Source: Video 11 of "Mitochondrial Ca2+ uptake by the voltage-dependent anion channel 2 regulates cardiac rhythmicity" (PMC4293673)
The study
The authors use zebrafish tremblor mutants, which lack the heart-specific sodium-calcium exchanger NCX1h and so have a defect in removing calcium from heart muscle cells. They test how chemicals and added or removed proteins that handle calcium affect the beating of the embryonic heart.

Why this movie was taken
It shows the heart of a living tremblor embryo at 1 day post fertilization (1 dpf), injected at the one-cell stage with mRNA for zebrafish VDAC2, a channel of the outer mitochondrial membrane. Companion movies show wild-type embryos with and without the mRNA, and a tremblor embryo without it; earlier work described uninjected tremblor hearts as moving chaotically, like fibrillation. Single panel, apparently transmitted light in natural colour; no fluorescent marker is mentioned for this movie. No labels, clock or scale bar are visible in the frames seen; frame interval and scale are not given for this movie.

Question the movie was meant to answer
How does the heart of a tremblor embryo given VDAC2 mRNA move, and is its movement regular or irregular, local or coordinated?

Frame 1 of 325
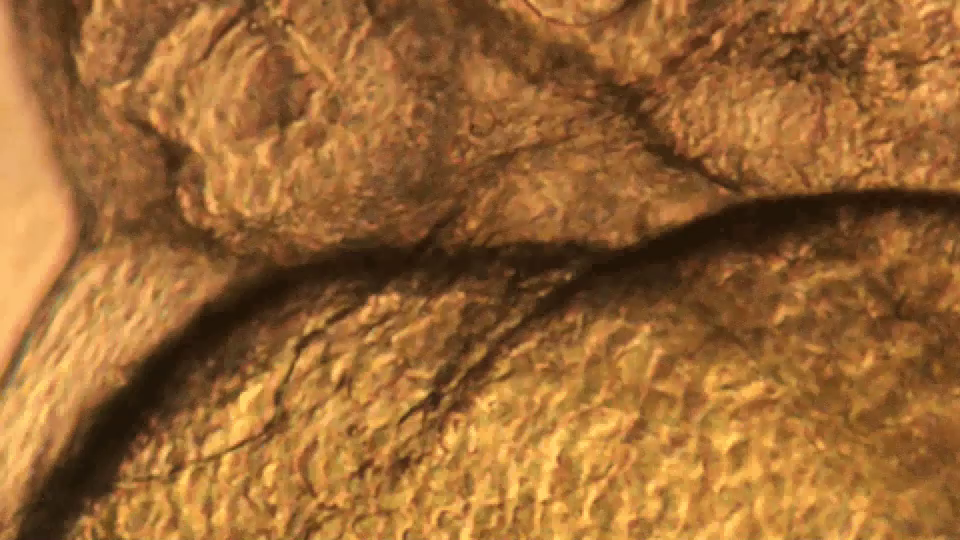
The heart of this 1-day-old tremblor embryo is probably the soft-walled tube lying across the front of the granular yolk. Its walls appear to be the two oblique dark lines that run from the dark head-yolk boundary onto the yolk, with the eye and head tissue above. Contrast comes only from how tissue bends and absorbs light, so the walls are hard to trace and calcium itself is not seen.

At this age the zebrafish heart is normally a simple tube, with a thin layer of cardiomyocytes around an endocardial lining. In a healthy tube, excitation starts at the venous end and passes from cell to cell. Each cell's calcium rises to drive contraction, then must be cleared, partly through NCX1h, before the next beat. Without NCX1h, clearance is poor, and earlier work described tremblor hearts as moving chaotically, with cells contracting out of step.

This embryo also received mRNA for VDAC2, a channel that lets ions, including calcium, cross the outer mitochondrial membrane. The test is whether extra VDAC2, perhaps by giving calcium another route out of the cytosol, lets the wall contract together. A single frame shows the tube's position, but not whether it is contracted or relaxed, nor its rhythm.

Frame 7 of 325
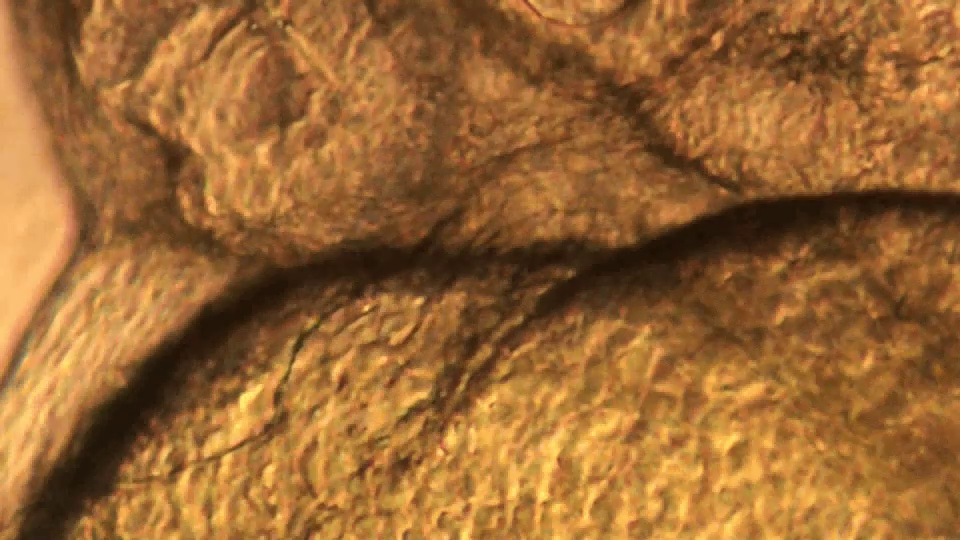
The heart is probably relaxing. The lines along both sides of the tube move apart in small, progressive steps, so the muscle walls are letting the tube widen, while the eye, head-yolk border and yolk away from the heart hold still. This supports the earlier reading that these lines belong to the heart, and argues against drift of the whole embryo. The wall nearer the front of the yolk moves outward, settling into a thinner and steeper line. The opposite wall also shifts outward, and its crisp lower end softens as its paired dark and light edges rearrange.

Slow, smooth widening on both sides is what cardiomyocytes would produce as they lower their calcium and lengthen, with blood or fluid perhaps filling the lumen. One side could still be following the other passively. The lumen itself is not resolved, so widening is judged from the outer lines. This is only part of one beat, so it shows neither a repeating rhythm nor rescue by VDAC2.

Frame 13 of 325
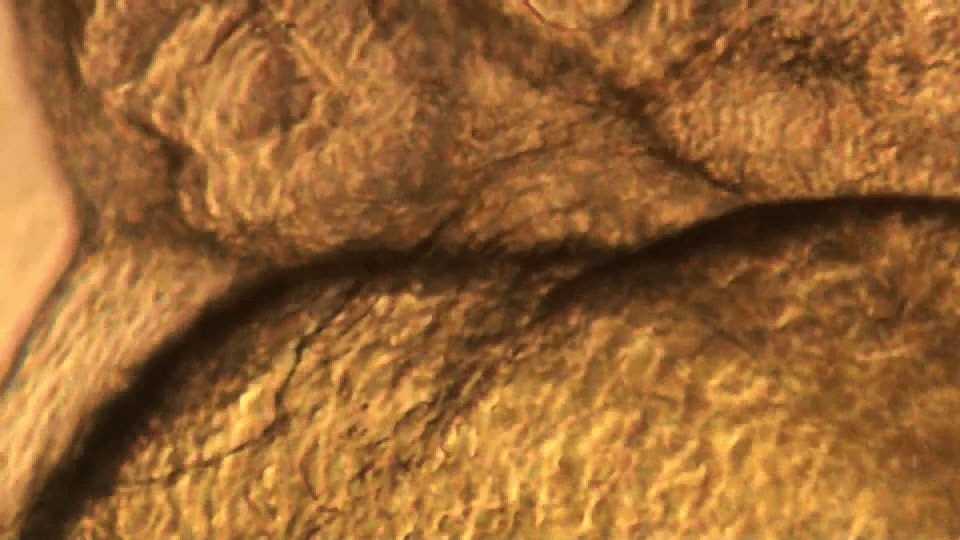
The heart rests in its widened, relaxed form until frame 11, and then the whole embryo shifts. The wall nearer the front of the yolk finishes moving outward by about frame 8, and neither wall moves much for the next few frames, as expected of heart muscle waiting between beats with its calcium low.

The sudden change over frames 12 and 13 is probably not a heartbeat. The eye, the head tissue and the head-yolk border move down together, the border and the back of the head somewhat more than the eye, whereas the deeper yolk hardly moves. The two walls blur and are carried in the same direction instead of closing on each other, which is what contraction of the tube would do. The embryo may have twitched its body or resettled; at this age trunk muscle often contracts spontaneously, but no trunk is in view to confirm it. The heart has therefore shown one relaxation and one rest so far, and no rhythm can be judged yet.

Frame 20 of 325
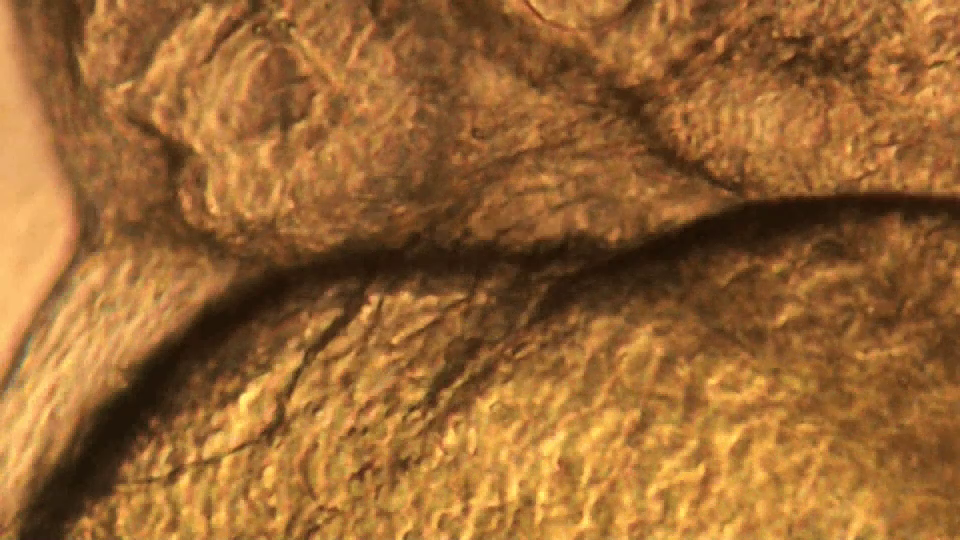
The heart contracts, and the contraction sweeps along the tube. After a still period to about frame 15, the wall nearer the front of the yolk swings toward the opposite wall over frames 16 to 20, moving first at its end farthest from the head. The opposite wall follows roughly two frames later, drawing inward and gathering into a dark band. Tissue just above the head-yolk border starts to move last, at about frames 19 to 20. Because the walls approach each other, this is narrowing of the tube by shortening muscle, not relaxation.

The embryo is still in its shifted position and the head-yolk border starts to creep back from about frame 18. That could carry the tube slightly, but it cannot pull two walls toward each other.

A delay along the tube is what excitation passing from cell to cell would give. At about this age the venous end lies toward the front of the embryo relative to the arterial end (PMC8354640), and zebrafish contractions normally start at the venous end (PMC3473062), so the direction is probably the normal one. One sweep does not show regularity.

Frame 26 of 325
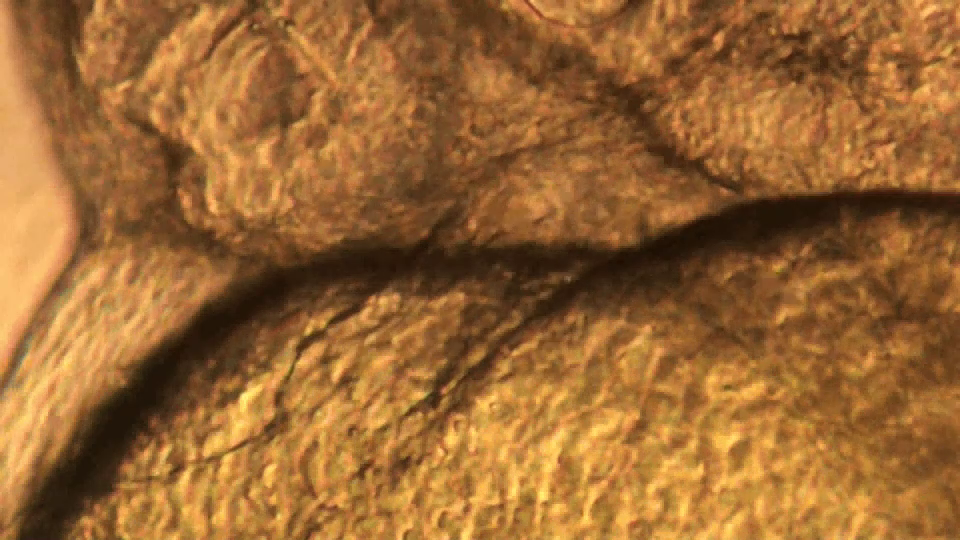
The heart completes its contraction, holds briefly at its narrowest, and begins to relax. The wall farther from the front of the yolk draws inward until about frame 23 and resolves into a straight pair of dark and light edges, while the nearer wall bends into a kinked, shallower course. The two walls are then at their closest, so this form is the contracted tube. By frames 25 to 26 both begin to ease apart. Tissue above the head-yolk border moves most strongly at frames 20 to 22, and a dark line sharpens across the border soon after, so the sweep reaches the part of the tube beneath the head.

The eye, head and border also return to their earlier position over frames 21 to 23. Part of the visible change in those frames is this body shift, but only the heart changes shape.

Frame 26 closely matches frame 1, so the movie began in the same early relaxation, about 26 frames ago. Cardiomyocytes that shorten in sequence and then relax smoothly are probably raising and lowering calcium in turn. One interval cannot show regularity or rescue by VDAC2.

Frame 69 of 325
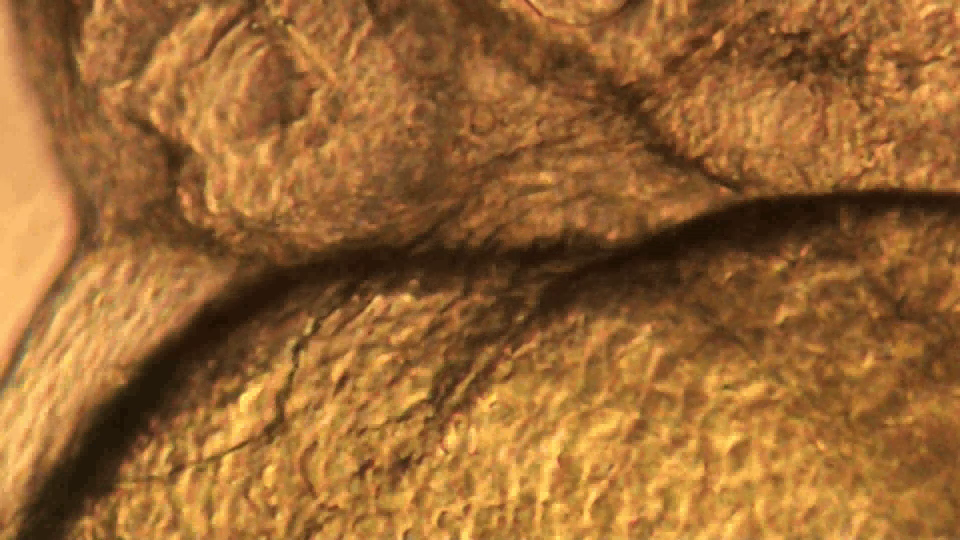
The heart repeats the same contraction, the first real evidence of rhythm in this embryo. The walls finish moving apart by about frame 35 and rest. From frame 42 the near wall swings inward, the far wall follows at about frame 44, and tissue above the head-yolk border joins at about frame 46. The tube is narrowest near frames 48 to 51, in the form seen around frame 24, and has widened again by about frame 58. By frame 69 the near wall is just starting the next swing. Successive swings begin about 26 frames apart.

Each beat is uneven: the walls close in about four frames, then take roughly ten to part, followed by a rest. The order also repeats, from the end of the tube over the yolk toward the head, as a travelling wave of excitation would produce. The embryo is still here, so body movement does not explain it.

Repeatable, ordered motion means that neighbouring cardiomyocytes follow one another instead of twitching independently, which argues against fibrillation-like activity. Extra VDAC2 may help by letting mitochondria take up calcium, but rescue needs the uninjected comparison.

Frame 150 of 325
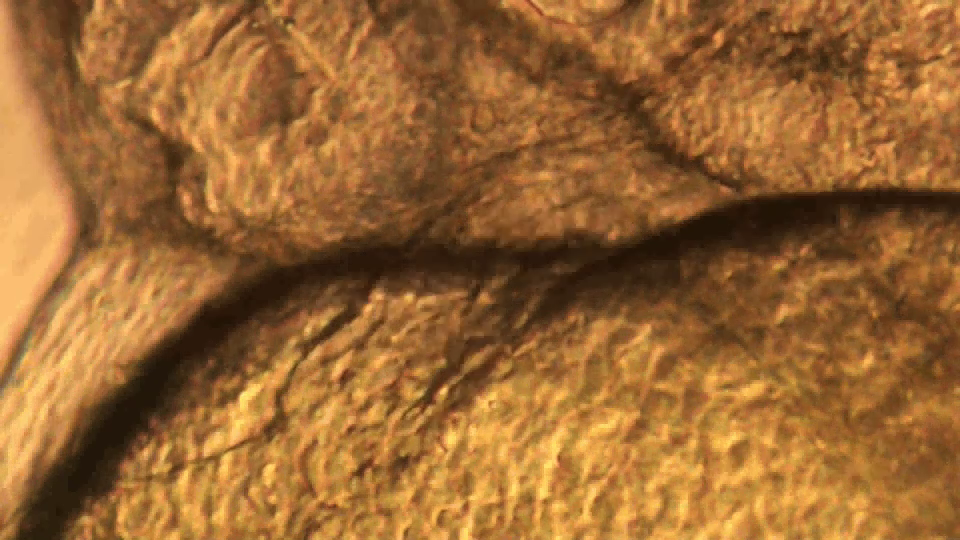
The heart keeps contracting at nearly the same pace, which strengthens the case for a regular rhythm. New contractions start at the near wall at about frames 68, 94, 117 and 144, and reach the tissue above the head-yolk border three to six frames later each time, where they arrive 24 to 26 frames apart. No beat is missed and no extra contraction appears between them.

The last of these shows the sequence. Both walls rest through frame 143. The near wall's upper part then swings toward the far wall and darkens, a crease appears between them near the head, the far wall starts inward at about frame 147, and tissue beneath the head follows at 148. By frame 150 the tube is close to its narrowest, in a form like frame 125.

Four sweeps in the same direction fit one pacemaker region driving the tube, with each cardiomyocyte exciting the next. The rest between beats suggests that calcium falls far enough, despite absent NCX1h, for the muscle to wait for the next signal. VDAC2-aided mitochondrial uptake could explain this, but the movie does not measure it.

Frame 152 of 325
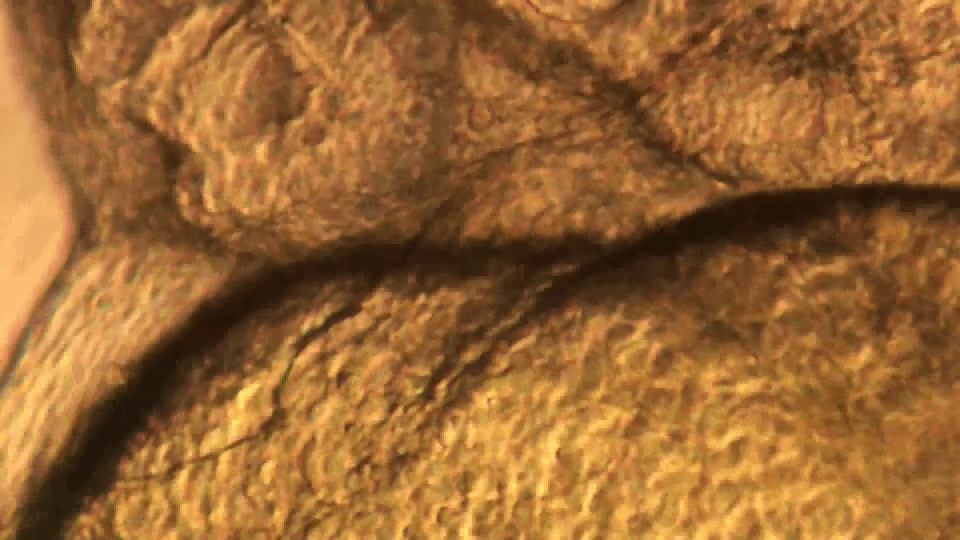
The heart reaches the peak of its contraction while the whole embryo shifts. The far wall's broken dark patches join into a straighter pair of dark and light edges, drawn in close to their innermost position. The crease between the walls near the head fades, and the near wall bends into its kinked course. Tissue beneath the head is moving strongly too, so the contraction has reached that part of the tube. This is the contracted form seen around frames 24 and 50.

The embryo itself moves in these two frames. The eye, head tissue, head-yolk border and yolk all rise, the border about three times as far as the eye. This resembles the shift at frames 12 and 13 in speed but goes the opposite way, and could be a body twitch or resettling. It makes the yolk texture change abruptly and exaggerates the wall motion, so the size of this beat should not be compared with others.

The beat had already begun several frames before the shift, so the body movement did not trigger it, and the rhythm carries on through the disturbance. How VDAC2 contributes remains unmeasured.

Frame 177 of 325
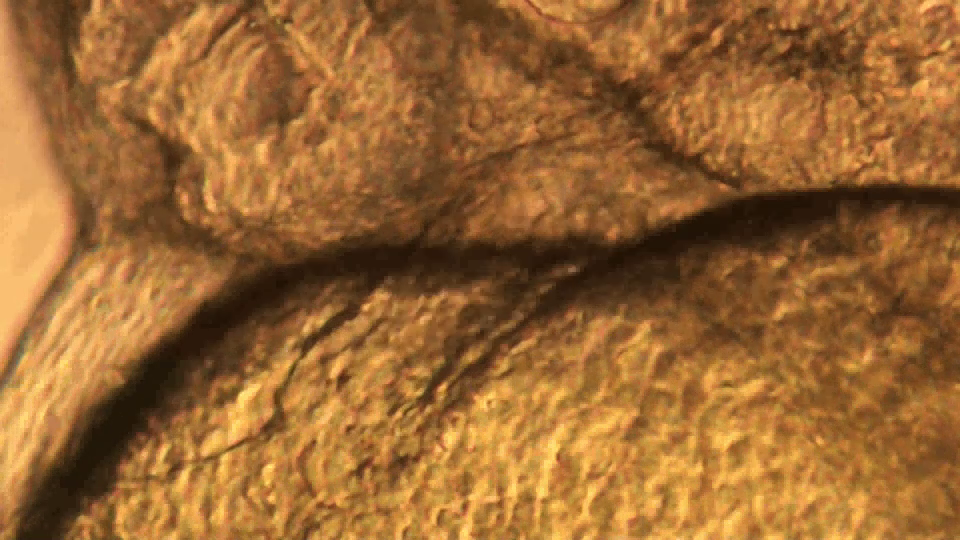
The heart completes one whole beat here, followed all the way through: it relaxes, rests and contracts again, so that by frame 177 both walls are back near their contracted form of frame 152. After frame 153 the walls part gradually until about frame 163, while the shifted embryo partly settles back. They change little through frame 169. The near wall swings inward at frames 170 to 174, the far wall draws in from about 172, and tissue above the head-yolk border follows from about 174. At frame 177 the near wall is kinked and the far wall is at its innermost, so the tube is at its narrowest.

The walls close in about four frames but took about ten to part, and then rested. Slow parting probably reflects calcium being cleared and the tube refilling, with no drive until the next signal.

The dark line across the head-yolk border is clear during relaxation, at frames 156 to 165, and fades as the contraction sweeps past. No extra twitch appears, fitting cardiomyocytes that cycle calcium in orderly succession, possibly with VDAC2-aided mitochondrial uptake.

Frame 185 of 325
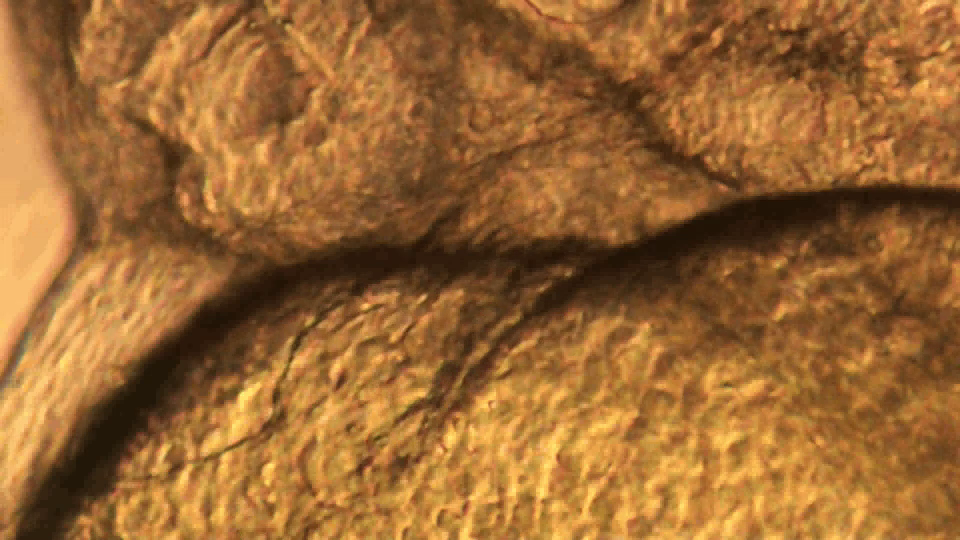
The heart is probably relaxing and starting to refill, as it did 25 frames earlier. The near wall's upper part gradually moves away from the far wall and thins into a fine, steep line, while the far wall broadens into a dark band. By frame 185 both resemble their form at frames 156 to 160, so the return phase repeats in order as well as pace. The gradual widening between the walls supports reading the earlier inward swing as contraction, though the lumen itself remains unclear.

The dark line across the head-yolk border strengthens by frame 178 and persists, again just after the fast wall movement. A delay tied to the beat makes random focus change less likely and fits excitation travelling along the tube, although passive pulling could also produce it.

Relaxation shared along the wall implies that many cardiomyocytes are lowering cytosolic calcium together despite lacking NCX1h. The sarcoplasmic reticulum and VDAC2-aided mitochondria are plausible routes, but neither is measured here.

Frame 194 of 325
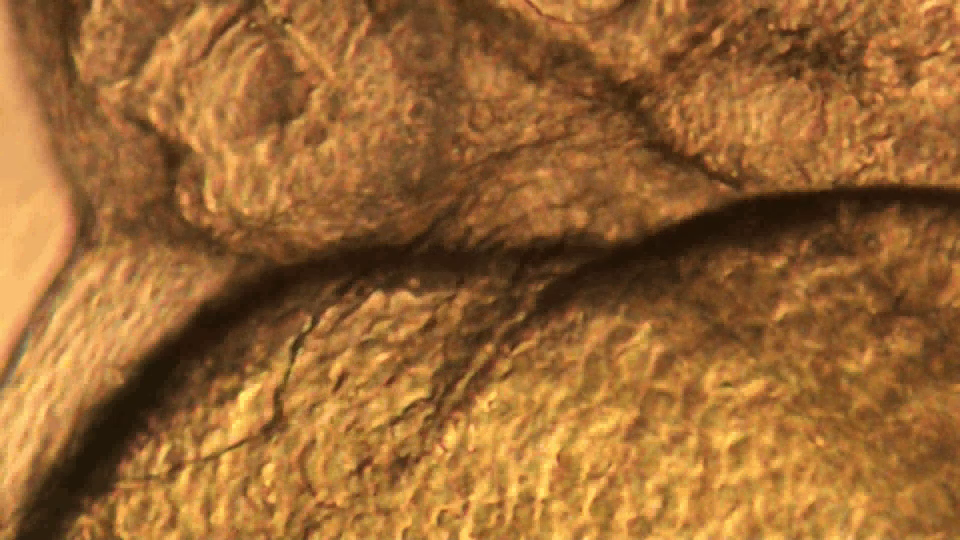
The heart finishes relaxing, rests for a few frames, and just begins its next contraction. To about frame 189 the walls complete their parting, and the far wall's broad dark band thins into narrower paired edges. Both walls then hold nearly still. At frames 193 to 194 the near wall starts inward, first at its end farthest from the head, while the far wall has not yet responded. The dark line across the head-yolk border fades gradually over the same period. The eye and distant yolk hold still.

This start comes 23 to 24 frames after the last one at frame 170, so the pacemaker keeps time. It also begins at the same end of the tube, as expected if one pacemaker region leads.

The absence of a sudden local twitch during the rest matters. Cardiomyocytes overloaded with calcium between beats tend to release it spontaneously and contract out of turn. A quiet rest suggests that resting calcium stays low enough for the wall to wait for the next shared excitation. Mitochondrial uptake through VDAC2 could help, but calcium is not seen here.

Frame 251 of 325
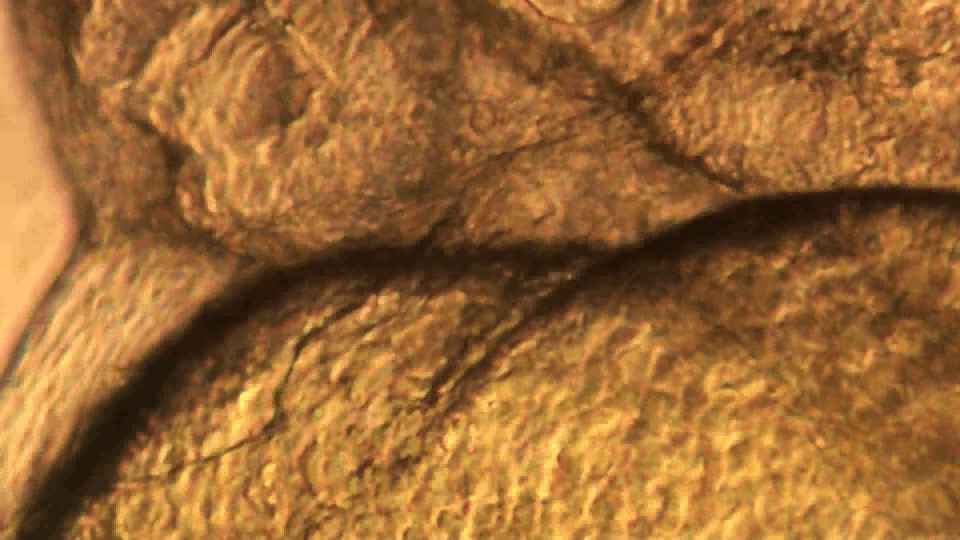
The heart holds its pace and order of movement, so this embryo's cardiomyocytes appear to be in a steady cycle. Three contractions start at the near wall, at about frames 194, 217 and 241, or 23 to 24 frames apart. None is missed and no extra one appears.

In the last of them, both walls rest through frame 240. By frame 245 the near wall's upper part has swung inward and darkened, the far wall's lower end redraws, and a crease appears between them. The tube is narrowest at about frames 246 to 249, and by frame 251 it is starting to widen. Tissue beneath the head follows the near wall by about four frames in every beat, and the line across the head-yolk border, faint at the swing, returns by frame 251. This repeated lag fits excitation running from the yolk, normally the venous side, toward the head; passive pulling alone should act almost at once.

Growing calcium overload would probably slow relaxation or trigger stray twitches, and neither is apparent. VDAC2-aided mitochondria may buffer each beat's calcium, but they must eventually release it, so other pumps probably export it without NCX1h.

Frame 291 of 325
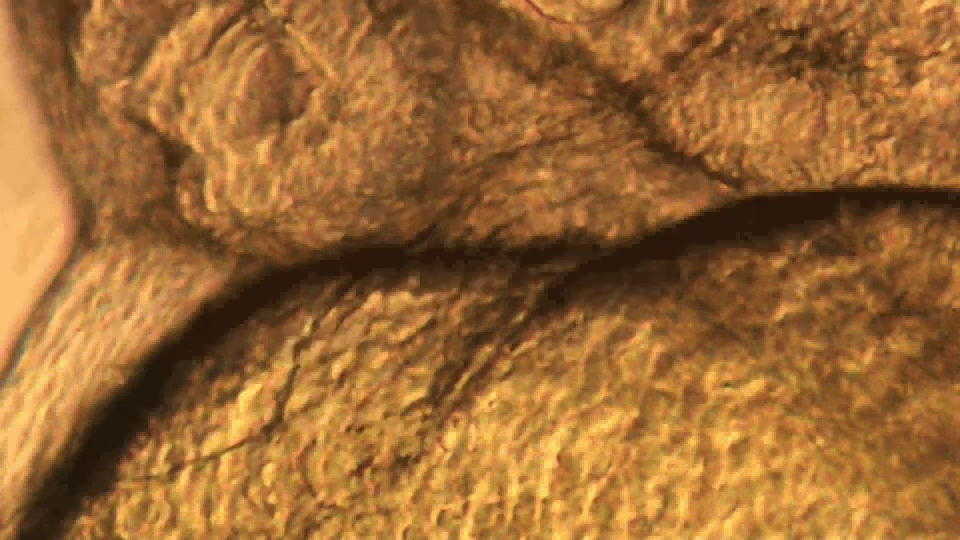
The heart completes another full beat and starts the next, still in the same order late in the movie. The walls part until about frame 260 and rest. The near wall then swings inward from frame 264, the far wall follows from about 267, and tissue above the head-yolk border from about 269. The tube is narrowest near frames 270 to 274, in the same form as frame 249, and then widens and rests again. From frame 289 the near wall starts inward once more. At frame 291 it is in mid-swing, while the far wall has barely begun to move and the tissue beneath the head is not yet in its fast movement, as at frame 266.

The line across the head-yolk border is still clear at frames 266 to 267, fades at 269 to 271 and recovers by 275. It therefore changes after the near wall has started, in keeping with a contraction that travels toward the head.

No stray twitch interrupts the cycle. That fits calcium being cleared well enough between beats despite absent NCX1h, perhaps through VDAC2-aided mitochondrial uptake, but attributing the rhythm to VDAC2 requires the uninjected mutant.

